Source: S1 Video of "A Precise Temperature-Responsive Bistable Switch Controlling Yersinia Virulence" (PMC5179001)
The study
RovA is a temperature-sensing protein of the gut pathogen Yersinia pseudotuberculosis that controls virulence genes and its own gene, rovA. Earlier work on whole cultures showed it is active at 20-25°C and less active and degraded at 37°C. The authors measure rovA expression in single cells at different temperatures, in culture and in infected mice.

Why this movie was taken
To follow rovA expression in living bacteria over generations at a constant 32°C. The bacteria (apparently wild type; the strain is not named for this movie) carry a plasmid with the rovA promoter driving eGFP-LVA, a green fluorescent protein with reduced stability, so green reports recent rovA promoter activity. Cells lie under a 2% LB-agar block and are filmed with a 40x oil objective. Single panel: green fluorescence over a grey transmitted-light image (phase contrast in the caption), which also shows non-fluorescent cells. It starts from one bacterium; one frame pair every 12 min, for 588 min (clock in h:min:s). No scale bar is given.

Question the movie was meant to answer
How does rovA promoter activity behave over time in individual cells and their descendants at a constant temperature?

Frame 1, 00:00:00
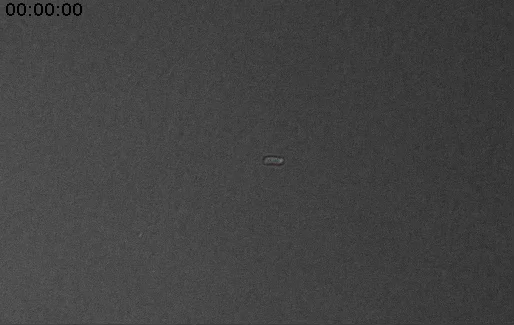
A single *Yersinia pseudotuberculosis* cell lies under nutrient agar at 32°C, ready to found a clonal microcolony, and its rovA promoter is giving little or no reporter output. The cell is one short rod with no clear division constriction. Its interior shows at most a trace of eGFP-LVA, too close to background to call the promoter on or fully off.

From other work, RovA is a dimeric, MarR-family DNA-binding protein. At moderate temperature it activates invasin (invA), partly by relieving H-NS silencing, and it also activates its own gene, forming a positive feedback loop. Warming weakens its DNA binding and exposes it to proteolysis, mainly by Lon, so RovA acts as its own thermometer. At 32°C, between the two regimes, small differences in RovA amount could either build through the loop or die away, so genetically identical cells might diverge. That is a possibility to test, not something this frame shows.

The LVA tag sends eGFP to the cell's proteases, so the signal can fall when transcription stops as well as rise when it starts. Growth dilutes it too, and maturation delays its appearance. Because every descendant will share this one ancestor, the movie can ask whether promoter state is uniform, inherited along lineages or switched between relatives.

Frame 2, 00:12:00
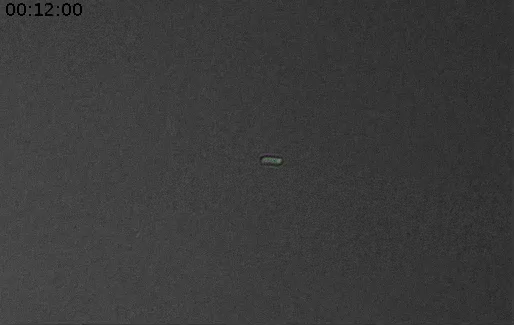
The founder now carries a weak but recognisable eGFP-LVA signal, so its rovA promoter has probably been active recently. The signal fills the cytoplasm along the rod, as expected for a soluble reporter, and stands out from the background better than at the start. This leans the earlier "on or off" uncertainty toward low-level expression. One step is not yet a trend, though, because overall image brightness also shifted between the frames.

If the rise is real, 12 minutes is short for a full cycle of new transcription, translation and chromophore maturation. Some of the light may therefore come from eGFP made before filming and only now maturing. Continued synthesis would have to outpace proteolysis and dilution for the signal to hold.

The cell is still a single rod with no constriction, and any elongation is barely measurable. It may still be in lag, adjusting to the agar and 32°C, so growth has diluted the reporter little so far.

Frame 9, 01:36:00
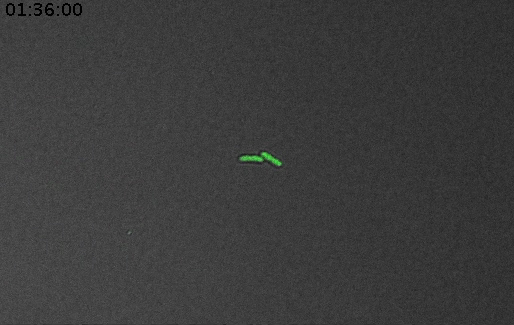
The founder has left lag and divided, and both daughters have strongly raised eGFP-LVA, so the rovA promoter is clearly active at 32°C. The rod, which had barely lengthened before 00:12, now elongates steadily, shows a midcell constriction by 00:48, and becomes two distinct cells by 01:12. Total cell length roughly doubles relative to 00:12.

The reporter rises unevenly: it is modest from 00:24 to 00:48, much stronger by 01:12, then roughly level. Because the cells brighten while adding volume, synthesis must exceed dilution and proteolysis, so late maturation of old eGFP cannot be the main source. RovA autoactivation could drive the rise, but recovery of general protein synthesis after lag would look similar.

The sisters are equally bright at 01:24, as expected from shared cytoplasm. By 01:36 one is about a tenth brighter, and neither is yet at display saturation, so this may be a first sign of divergence, though the difference is small. As they elongate against the agar, the pair bends at the division site, and by 01:36 their new poles have slipped past each other, consistent with completed separation.

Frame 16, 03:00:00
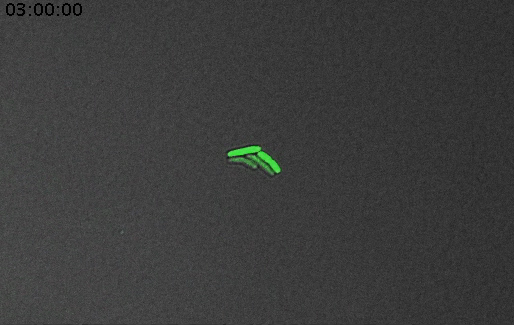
The founder's two daughters come to take opposite paths in rovA expression, and each passes its state to both of its own daughters. One sister is clearly brighter at 01:48, when it is already constricting; the other constricts by 02:00, and by 02:12 there are four cells, a brighter pair from one sister and a dimmer pair from the other, side by side under the same agar. Both lines brighten at first, so both promoters are active. The brighter pair then nears display saturation, while the dimmer pair turns round after about 02:24, falls to roughly half by 03:00 and elongates meanwhile.

That half-loss in 36 minutes is faster than growth alone could dilute it, since the cells take about 70 minutes to double. Proteolysis of eGFP-LVA must therefore be adding to dilution after promoter activity drops; in E. coli an LVA-tagged protein has a half-life of about 13 minutes at 37°C and 41 minutes at 25°C (PMC3511798). Some focus loss could exaggerate the fall. Shared temperature and ancestry make a heritable regulatory state plausible: a small RovA difference between sisters could be amplified by autoactivation in one and decay in the other. RovA itself is not seen, however, and unequal plasmid copy number could produce a similar lineage split.

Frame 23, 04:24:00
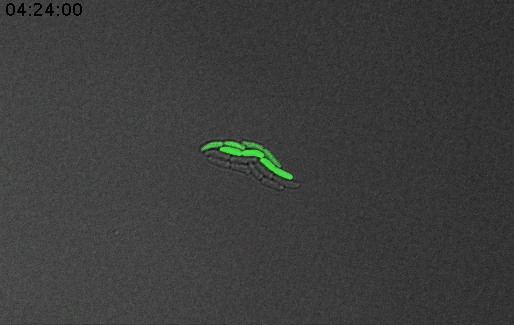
The rovA-high lineage now splits in turn: one bright cell's descendants lose reporter while its sister's stay near saturation. The two bright cells divide between about 03:12 and 03:36. All four daughters stay bright until about 04:00, then both daughters on the outer flank fade together, continuing as one elongates and the other divides. This shared timing suggests a low-expression tendency inherited from their mother, though saturation hides when their decline began. The drop outpaces visible growth, so eGFP-LVA proteolysis probably adds to dilution once synthesis falls.

The earlier dim lineage has become essentially non-fluorescent, yet its cells are clearly outlined and dividing, so focus loss no longer explains their fading. They grow at least about as well as the bright cells, so low reporter does not mean sick cells.

Touching relatives differ at one temperature, favouring internal state over local conditions. A high RovA state that sometimes collapses fits, but plasmid copy number remains possible. No low cell has switched back on.

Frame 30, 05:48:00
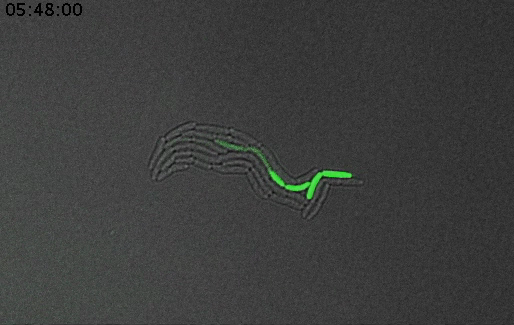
The rovA-high state collapses again along a family line, leaving only four strongly expressing cells in a growing, mostly low microcolony. The outer-flank relatives finish fading, reaching background by about 05:12. Of the four bright cells at 04:24, two neighbours, apparently sisters, then lose reporter in turn. One cell's descendants are dimming by 05:12 and almost dark by 05:48. The other's signal weakens mainly after 05:24 and lingers faintly. The remaining pair stays near saturation, and each divides around 05:24.

The stagger suggests that relatives inherit a tendency to switch off, perhaps a falling RovA level, while the exact moment differs between cells. Saturation and slow reporter loss mean promoter activity may have fallen earlier, even before these cells separated.

Repeated one-way losses fit autoactivation failing below a threshold as growth dilutes RovA and proteolysis removes it. Successive plasmid loss could look the same, and still no dark cell has regained signal. Low cells keep dividing, so the high fraction shrinks.

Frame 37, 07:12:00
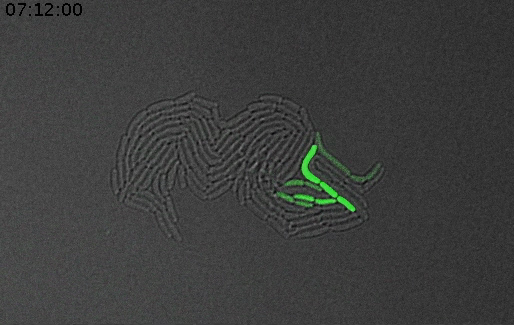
The rovA-high state keeps breaking down, and by 07:12 only one of the four bright cells has descendants that all stay near saturation: one long curved cell and two shorter ones. Its apparent sister, on the outer flank, dims from about 06:12 to 06:24, divides, and leaves two faint cells. In the other bright pair, one cell starts to dim from its outer end near 06:12 and divides. One of its daughter lines approaches background as it is drawn into the blurring fold, while the other keeps an intermediate signal and slides beneath the neighbouring cell's descendants. Together they form a touching cluster of six cells, two of them still bright and four intermediate.

These intermediate levels may be cells passing from high to low as eGFP-LVA is degraded and diluted, so they need not be a stable third state. Sisters parting repeatedly fits noisy RovA levels near the autoactivation threshold, or uneven plasmid inheritance.

The earlier fading pair has gone dark, and no dark cell clearly reactivates. Low cells multiply strongly, buckling the colony into folds. The long bright cell has not visibly divided although its sister has, but one cell cannot establish a cost of high expression.

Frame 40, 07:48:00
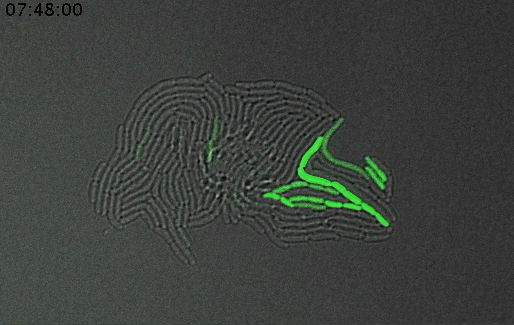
Some low cells now appear to switch rovA expression back on, so the low state is not a dead end. From 07:24, eGFP-LVA emerges in a short file of cells at the fold between the colony's two lobes, and more faintly in a file in the far lobe. Background haze also rises, but adjacent cells stay dark, favouring a cell-specific change.

Fading also reverses in many intermediate cells: the outer-flank cells and most of the cluster brighten while growing, so synthesis again exceeds loss. The flank's short cell divides into two daughters, which become brighter than their long relative. Yet two neighbouring cells in the cluster, one of them bright until now, peak at 07:24 and are dimmer by 07:48. Gain and loss therefore run side by side, and intermediate cells can go either way. The long bright cell narrows at its bend from 07:36, a probable division site.

Recovery rules out complete plasmid loss in these lines, though copy-number fluctuation remains possible. Noise could push RovA back above its autoactivation threshold. Near-synchronous increases also suggest a shared influence, perhaps crowding or nutrient depletion; in other work, RovA is scarcer in exponential growth than in stationary phase (PMC2676509). Yet the colony still expands, its covered area growing by half since 07:12, and its crowded centre seems to be piling up.

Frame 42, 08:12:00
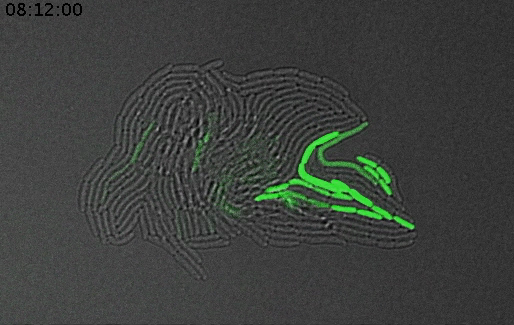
The return of rovA expression is spreading and strengthening among formerly low cells. The file in the far lobe is clearly brighter, and faint eGFP-LVA appears in further cells there and in the colony centre. Background haze falls meanwhile, so haze cannot explain these gains, which strengthens the case for true reactivation. Many touching cells stay dark, so any shared cue, such as crowding or nutrient depletion, probably only raises the chance of switching.

On the outer flank, the two short cells become four and approach saturation, while their long relative stays intermediate. Their synthesis therefore outpaces the dilution caused by division. Most cells of the former intermediate cluster also brighten, but two neighbours go the other way. One turns dim and diffuse, probably pushed out of focus by growth pressure, so its promoter state is unknown. The other divides, and its daughters keep dimming although their edges stay sharp, so this line probably is losing promoter activity while its relatives gain it. Blur in the centre hides exactly which cells there are active.

The narrowing on the bend of the long bright cell persists at the same place and deepens slightly, as expected of a slow or already completed septum whose halves have not parted. Neighbouring bright cells slide alongside its end.

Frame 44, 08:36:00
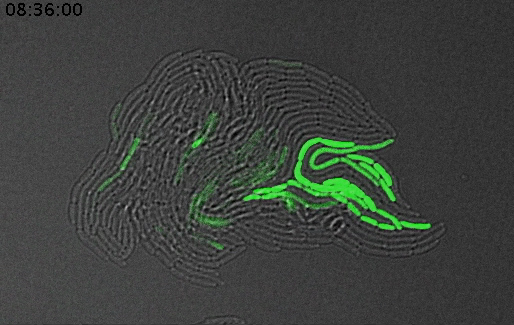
Reactivation of rovA is now reaching cells at the colony's rim as well as its folds. Faint eGFP-LVA appears in single cells on the outer edges of both lobes by 08:36, and a cell near the lower margin brightens from 08:24. Rim cells should be the best supplied with nutrients, so a strictly central crowding or starvation cue fits less well. Scattered switching, perhaps made likelier by a colony-wide change, fits better. The files in the far lobe and at the central fold also strengthen, yet most cells stay dark.

On the outer flank, the long intermediate cell brightens along its whole length, so its synthesis now clearly exceeds loss. Pressure from growing neighbours folds it into a tight hairpin, and a sharp break on the hairpin's inner arm by 08:36 probably marks a division site. Both sides of the break are similarly bright, as expected from shared cytoplasm. The narrowing on the bend of the long bright cell now approaches a gap, so it is most likely dividing there, even though saturation hides septa elsewhere along it.

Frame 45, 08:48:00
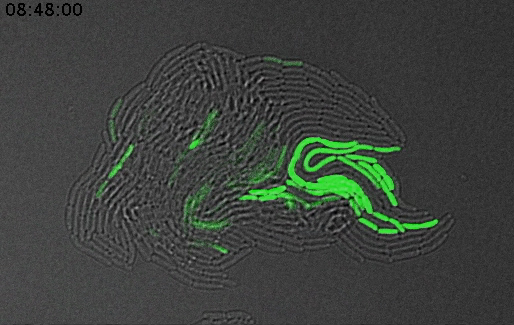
Reactivated cells are strengthening rovA expression and passing it to their daughters. On the outer flank, the hairpin cell brightens to near saturation, and a gap now sets off its outward-pointing end, in addition to the earlier break on its inner arm. This once-intermediate filament therefore appears to be dividing into several bright cells. Its signal rises through division, so synthesis still outpaces dilution and proteolysis, as expected if RovA autoactivation has re-engaged.

At the rim, the faint stretch on the near lobe now resolves as two end-to-end rods with similar eGFP-LVA, probably sisters sharing one mother's cytoplasm, and the far lobe's rim cells brighten slightly. Their neighbours stay dark, so switching remains sparse.

The narrowing on the bend of the long bright cell is shallower now, probably because its halves are pressed together at the bend. Delayed septation or delayed separation in both long cells is possible, but long cells include formerly intermediate ones, so high rovA expression need not be the cause.

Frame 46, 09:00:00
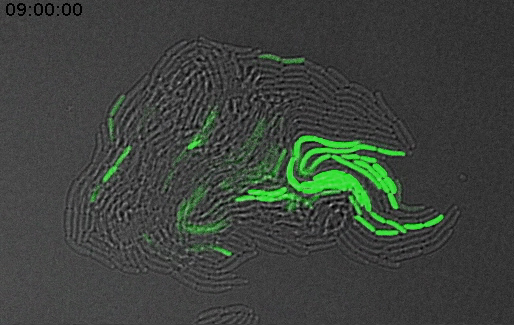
The rovA-high cells are dividing without losing expression, and the long bright cell is among them. Its two arms meet at a sharp, offset step on the bend, exactly where it had been narrowed since 07:36, suggesting that a septum formed there earlier and now gives way under pressure from growing neighbours. At the outer tip, a curved bright cell becomes two end-to-end cells, and a short rod beside the hairpin also splits. All the products stay near saturation, so their synthesis keeps pace with dilution, though saturation hides any modest decline.

The reactivated rim sisters on the near lobe elongate and brighten, as do the far lobe's rim cells, so promoter activity continues during growth there. Faint eGFP-LVA also appears in one or two formerly dark cells bordering the bright flank; glare may contribute beside the brightest cells. Most of the colony stays low, while blur in the piled-up centre still prevents a reliable reading.

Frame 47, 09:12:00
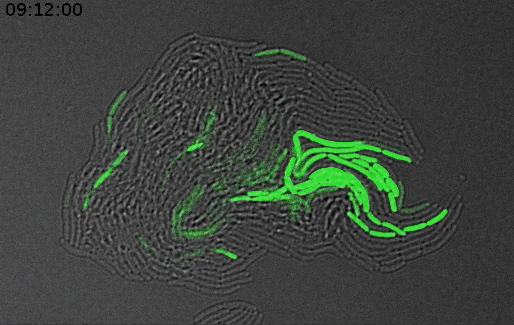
The long rovA-high cell has now divided: at the offset step on its bend, the two arms have slipped apart, leaving two free ends side by side, which supports the completed septum suggested at 09:00. Each product is also bent to a sharp corner roughly a cell length from the new ends, where pressure from growing neighbours may be bending it at another division site, although saturation hides any septum. Both products stay near saturation, so synthesis still keeps pace with dilution and proteolysis.

Low cells beside the bright flank are also reactivating. Two slender rods there show about twice the eGFP-LVA of the previous frame. One reaches well beyond the bright group and carries signal along its whole length, strongest at the end nearer the group, so glare alone cannot explain it. Other cells touching the bright group stay dark, which argues against contact alone spreading the state.

The reactivated rim sisters elongate and brighten slightly, so their promoters remain active. Most of the colony stays low, and the piled-up centre is still too blurred to score.

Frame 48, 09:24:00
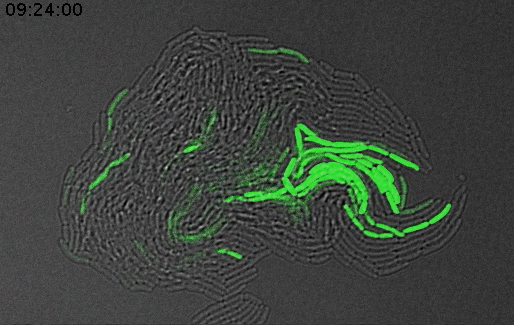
The rovA-high cells keep dividing, and divided cells now give way mechanically under crowding. On the outer of the long bright cell's two products, the cell beside the sharp corner separates from the next one, whose freed end slips inside the fold. That corner may therefore have buckled near a division site. In the outward-curving chain, the innermost rod becomes two end-to-end cells and its neighbour is deeply constricted into two. All remain near saturation, so synthesis probably still offsets dilution and proteolysis.

Reactivation stays sparse. Faint eGFP-LVA now marks a few outer cells of the far lobe, and a slender cell along the bright outer arm shows somewhat more signal, though glare may add to it. The near lobe's rim sisters hold their signal as they lengthen, and a division site appears in each, so this reactivated line is continuing through its next division.

A separate dark microcolony, probably from another founder, now meets the lower margin. Its cells should not be counted in this lineage, but at this stage they too are rovA-low.

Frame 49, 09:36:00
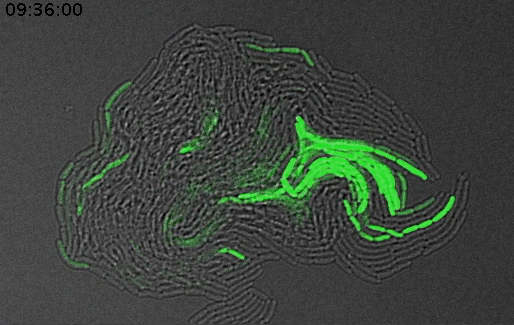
Growth pressure is now closing the fold in the rovA-high group, while expression persists through division. The open triangle on the outer arm collapses into a narrow spike, with its bright cells pressed together and hazy along their edges. Some are probably being pushed out of the single layer, so individual divisions there can no longer be followed. In the outward-curving chain, the long cell behind the tip becomes two end-to-end rods, both near saturation. A dimmer rod bridging the chain to the main bright group turns faint and diffuse; shutdown or displacement out of focus could explain it.

Reactivation continues mostly at the rim: the near lobe's two rim sisters have become a file of four rods, all carrying reporter, the far lobe's outermost cells gain eGFP-LVA, and a faint cell appears in the formerly dark region beyond the spike. One slender flank rod is now clearly two cells, the one nearer the bright group about half as bright again as its sister. That difference already ran along the rod at 09:12 and 09:24, so their cytoplasms had probably separated earlier and their levels are diverging. Several inner files weaken and blur, so piling-up may hide their promoter state. Most cells remain low.

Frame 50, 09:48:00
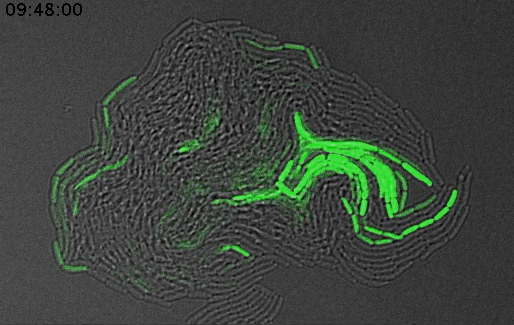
The colony ends the movie with mixed rovA states, still growing and dividing. In the outward-curving chain, the tip cell becomes two end-to-end rods, both near saturation, so synthesis still roughly matches dilution and proteolysis. The packed arch now resolves into many separate rods; some of these boundaries may be new divisions, others older septa revealed by sharper focus or less glare.

Reactivated cells along the far lobe's rim strengthen again, and faint eGFP-LVA appears in a few cells near its lower margin. The slender flank cells elongate and hold or raise an intermediate signal, and the curved one beside the bright group is now clearly two cells, so the reactivated state survives division there too. The near lobe's rim file is uneven, its inner end fading, and inner files remain blurred.

Across the movie, rovA states at 32°C pass to daughters for several generations yet are lost and regained among relatives. A noisy, self-reinforcing RovA switch could explain this, but RovA protein and plasmid copy number were not followed. Without another temperature here, the movie cannot show that 32°C itself creates the mixture.

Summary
RovA activates its own gene, so a modest difference in RovA between cells could be amplified and passed on at division, while growth and proteolysis push the level down. The movie fits such a loop but shows only promoter output. A nearly dark founder left lag and brightened by 01:12–01:36. Its two daughters' lines both brightened until about 02:12 and then diverged: one stayed high, while the other fell from about 02:24, faster than growth alone would dilute it, and was dark by 04:24. From about 04:00 to 07:12 the high lineage repeatedly lost expression along family branches, as eGFP-LVA was degraded and diluted. Low cells kept dividing and came to dominate: by 07:12 only about 6% of the colony area was clearly fluorescent. From 07:24, expression returned in scattered low cells, first near folds and in the far lobe, then at the rim by 08:36, while fading flank cells recovered. The fluorescent share rose to about 15% by 09:12. Loss continued alongside, since one line in the bright cluster dimmed between 07:24 and 08:24. By 09:48 a bright, dividing group persisted beside intermediate reactivated cells and a mostly low majority, with crowding blurring the colony's centre.

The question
At constant 32°C, rovA promoter activity is neither uniform nor fixed. Cells sharing one ancestor occupy high, low and intermediate reporter states. Relatives often keep a state for several divisions, but cells leave the high state (mainly 02:24–08:24) and some low cells re-enter expression (07:24–09:48) and pass it to daughters. The movie answers the descriptive question clearly for this one microcolony: 04:24 shows lineage divergence, 08:12 reactivation and 09:48 the final mixture. The study's companion movies at 32°C agree that both directions occur. It answers the mechanism only partly. Saturation, slow reporter loss and central pile-up hide exact switching times, and neither RovA nor plasmid copy number was followed. It cannot show whether two stable states exist or whether 32°C is required.

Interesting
1. Reactivation clusters after 07:24, following hours of mostly one-way loss. A colony-wide change, such as altered nutrients or density, may raise the switching probability, but crowding is not required: in a companion movie, single rods light up in dark clones of only about four to ten cells. I am moderately sure of the timing, but unsure of the cause. Perfuse fresh medium through a microfluidic device and see whether late reactivation disappears.

2. Relatives shut down close together: two sisters on the outer flank fade together from about 04:00. Their mother may have passed on a RovA level already falling below a threshold. Confidence is moderate, since uneven plasmid inheritance could do the same. Use a chromosomal rovA reporter with tagged RovA, and compare related with unrelated pairs.

3. One rovA-high cell grew very long. It carried a narrowing at its bend from 07:36, but its halves parted there only between 09:00 and 09:12. High expression or plasmid load might delay septation or separation, but other bright cells divided and a filament on the flank was only intermediate, so confidence is low. Measure length and division interval against expression in many cells, with membrane stain and an empty-vector control.

